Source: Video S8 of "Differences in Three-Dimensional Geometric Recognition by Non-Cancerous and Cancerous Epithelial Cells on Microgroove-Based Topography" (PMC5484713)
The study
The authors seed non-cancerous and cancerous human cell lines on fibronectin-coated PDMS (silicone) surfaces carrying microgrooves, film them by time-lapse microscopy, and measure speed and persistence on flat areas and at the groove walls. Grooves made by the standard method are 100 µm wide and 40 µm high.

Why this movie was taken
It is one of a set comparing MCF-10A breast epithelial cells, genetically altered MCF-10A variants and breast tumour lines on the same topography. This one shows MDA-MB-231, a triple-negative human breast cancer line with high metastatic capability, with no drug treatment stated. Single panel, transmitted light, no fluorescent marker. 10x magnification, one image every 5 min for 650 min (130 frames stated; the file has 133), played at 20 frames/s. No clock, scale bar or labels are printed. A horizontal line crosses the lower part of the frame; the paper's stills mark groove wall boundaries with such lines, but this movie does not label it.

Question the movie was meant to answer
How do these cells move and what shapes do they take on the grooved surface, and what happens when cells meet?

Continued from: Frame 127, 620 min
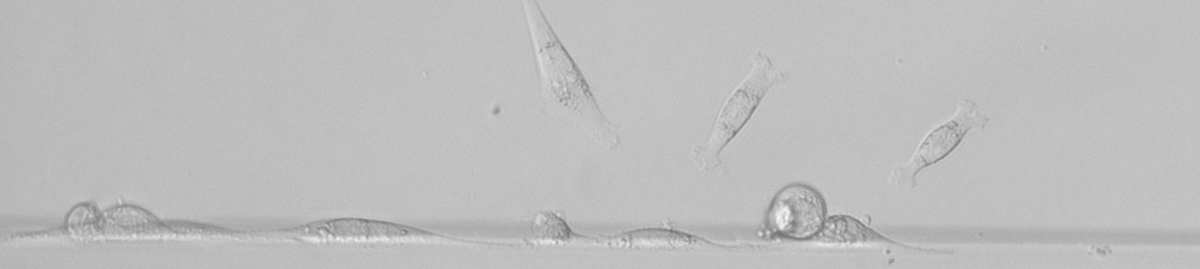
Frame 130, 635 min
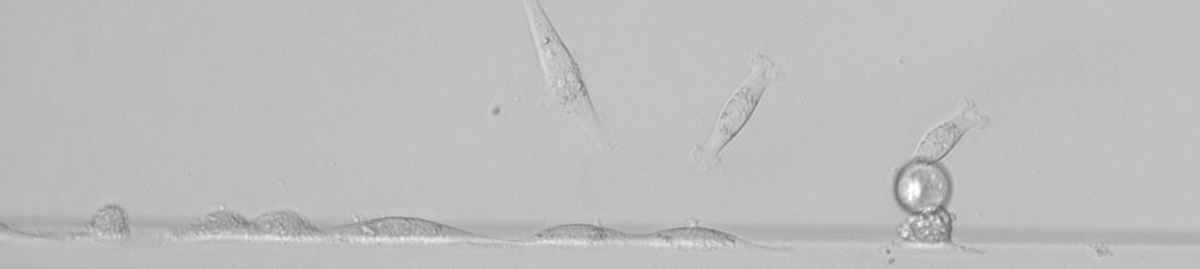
The neighbour, probably the carrier, releases its stored tension, and the sphere goes with it. By 625 min it has shortened along its outward process and stands as a compact, granular dome, probably by myosin II recoil after its rear let go. The smooth sphere travels over three round-cell diameters with it, together with its bright fragment, so it is probably carried, with little grip on the surface, as either a mitotic or a dying cell would be. Its size is unchanged and it still shows no cleavage, but its bright mass moves from one side to another, so the sphere rolls or the mass shifts within or over it. The sphere now lies over one lamella of the open-surface survivor, which neither retracts nor moves off within 10 min. The neighbour remains bunched.

In the row, the cell that had just recoiled re-spreads within 5 min and stays end to end with its neighbour. The far group loses its round-and-dome arrangement: two bodies appear about four diameters along the wall, near the old process, probably another recoil, and a third cell stands behind. Identities are uncertain. That third cell bunches forward by 630 min, then slips back.

The other open-surface cells barely travel, so fast movement remains concentrated at the wall.

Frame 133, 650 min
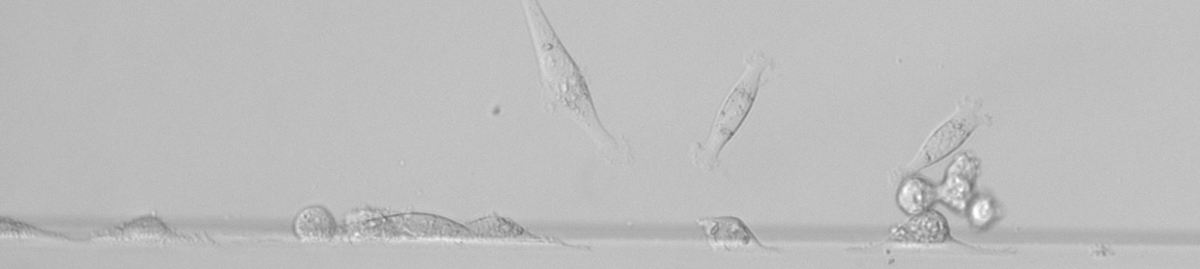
The sphere is now probably dividing, abnormally. It stays round to 640 min, becomes oval by 645 min, bright at both ends, and by 650 min a neck separates a smooth lobe from a knobbly, two-lobed mass, with a bright body beyond. About an hour and a half of rounding, then elongation before constriction, fits mitosis reaching anaphase and an actomyosin furrow; several lobes suggest multipolar division or violent blebbing. The outer body resembles the sphere's old bright mass, so the knobbly cell that lay over or inside it may have come free. In other breast and colorectal lines, mitosis can drive one cell into another, and hosts are more often multinucleate (PMC5505699). Apoptotic fragmentation remains possible, because one frame does not show whether the lobes survive. The survivor protrudes past the sphere and does not flee.

Along the wall, the recoiled row cell and the long, low cell beside it part by another recoil. The row cell rounds about two diameters away by 640 min, then flattens against the next cell in the row. Its former partner reaches into the gap, then withdraws and bunches the other way by 650 min. Row cells overlap there too, beside a round body, with identities uncertain.

The tapered cell's wall-facing end broadens into a lamella.

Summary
MDA-MB-231 cells on the probable groove wall, seen edge-on, move in stretch-and-recoil cycles. Thin processes extend along the line while the body stays low, then the rear lets go and the cell bunches up, often crossing several round-cell diameters between frames (25, 54, 162, 473 min), before spreading again. Integrin grip, actin protrusion and myosin II contraction would explain the cycle, but none was measured. Direction reverses often, so the wall sets an axis more than a heading. Cells meet, overlap, part and regroup throughout, and no stable sheet forms.

Open-surface cells mostly ruffle with little travel. One polarised cell creeps, loses its tail (39 min), turns (by 162 min) and reverses (by 276 min). Two compact cells join and rotate (79–133 min), form opposed lamellae (222 min) and separate at 354–359 min; the cell still in view becomes a two-ended spindle. By 547 min a large wall cell rounds; it stays a sphere of constant size from 571 to 640 min, then becomes several joined lobes by 650 min, through abnormal division or death.

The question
Partly answered. The shapes are clear: long spindles, low mounds and domes along the wall (0, 30, 443 min), and ruffled compact, tapered or two-ended cells on the open surface (0, 162, 650 min). Wall cells move lengthwise in bursts and reverse; open-surface cells travel less.

Meetings have no single outcome. Cells overlap and separate after a delay (20–25 min), reunite (44–49 min), swap partners (25 min), rotate together (79–133 min) or pass (409–419 min, probably again by 547 min). Immediate reversal is not the rule, and contact can last hours: one end-to-end pair on the wall stays together from 0 to 404 min. On printed lines, too, colliding cells may reverse, stick or walk past each other (PMC5161303).

Crowding and the hidden height of the wall obscure identities and overlaps, the line is unlabelled, and one field cannot give population speed or persistence, or compare cell lines.

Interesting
First, wall cells jump without touching a neighbour (49–54 min), so stored tension may drive bursts that resemble contact repulsion. I am fairly confident of the jump, less of its cause. Myosin II inhibition, with paxillin and myosin imaging at shorter intervals, would test it.

Second, the open-surface pair rotates, then pulls apart over hours through opposed lamellae. This could be slow contact inhibition of locomotion acting against a persistent junction. The sequence is clear, but the mechanism is a guess. Imaging Rac activity and cadherins, or disrupting the junction, would test it; sister cells that failed to separate also need excluding by lineage tracking.

Third, a cell rounds for about an hour and a half, is carried by a neighbour (620–625 min), then elongates and becomes lobed (645–650 min), while a bright body like its off-centre mass appears outside it. A long, multipolar mitosis with a second cell lying over or inside it fits best; apoptosis remains possible, and confidence is low. Differently labelled cells with histone and membrane markers, plus a caspase reporter and longer filming, would separate these.

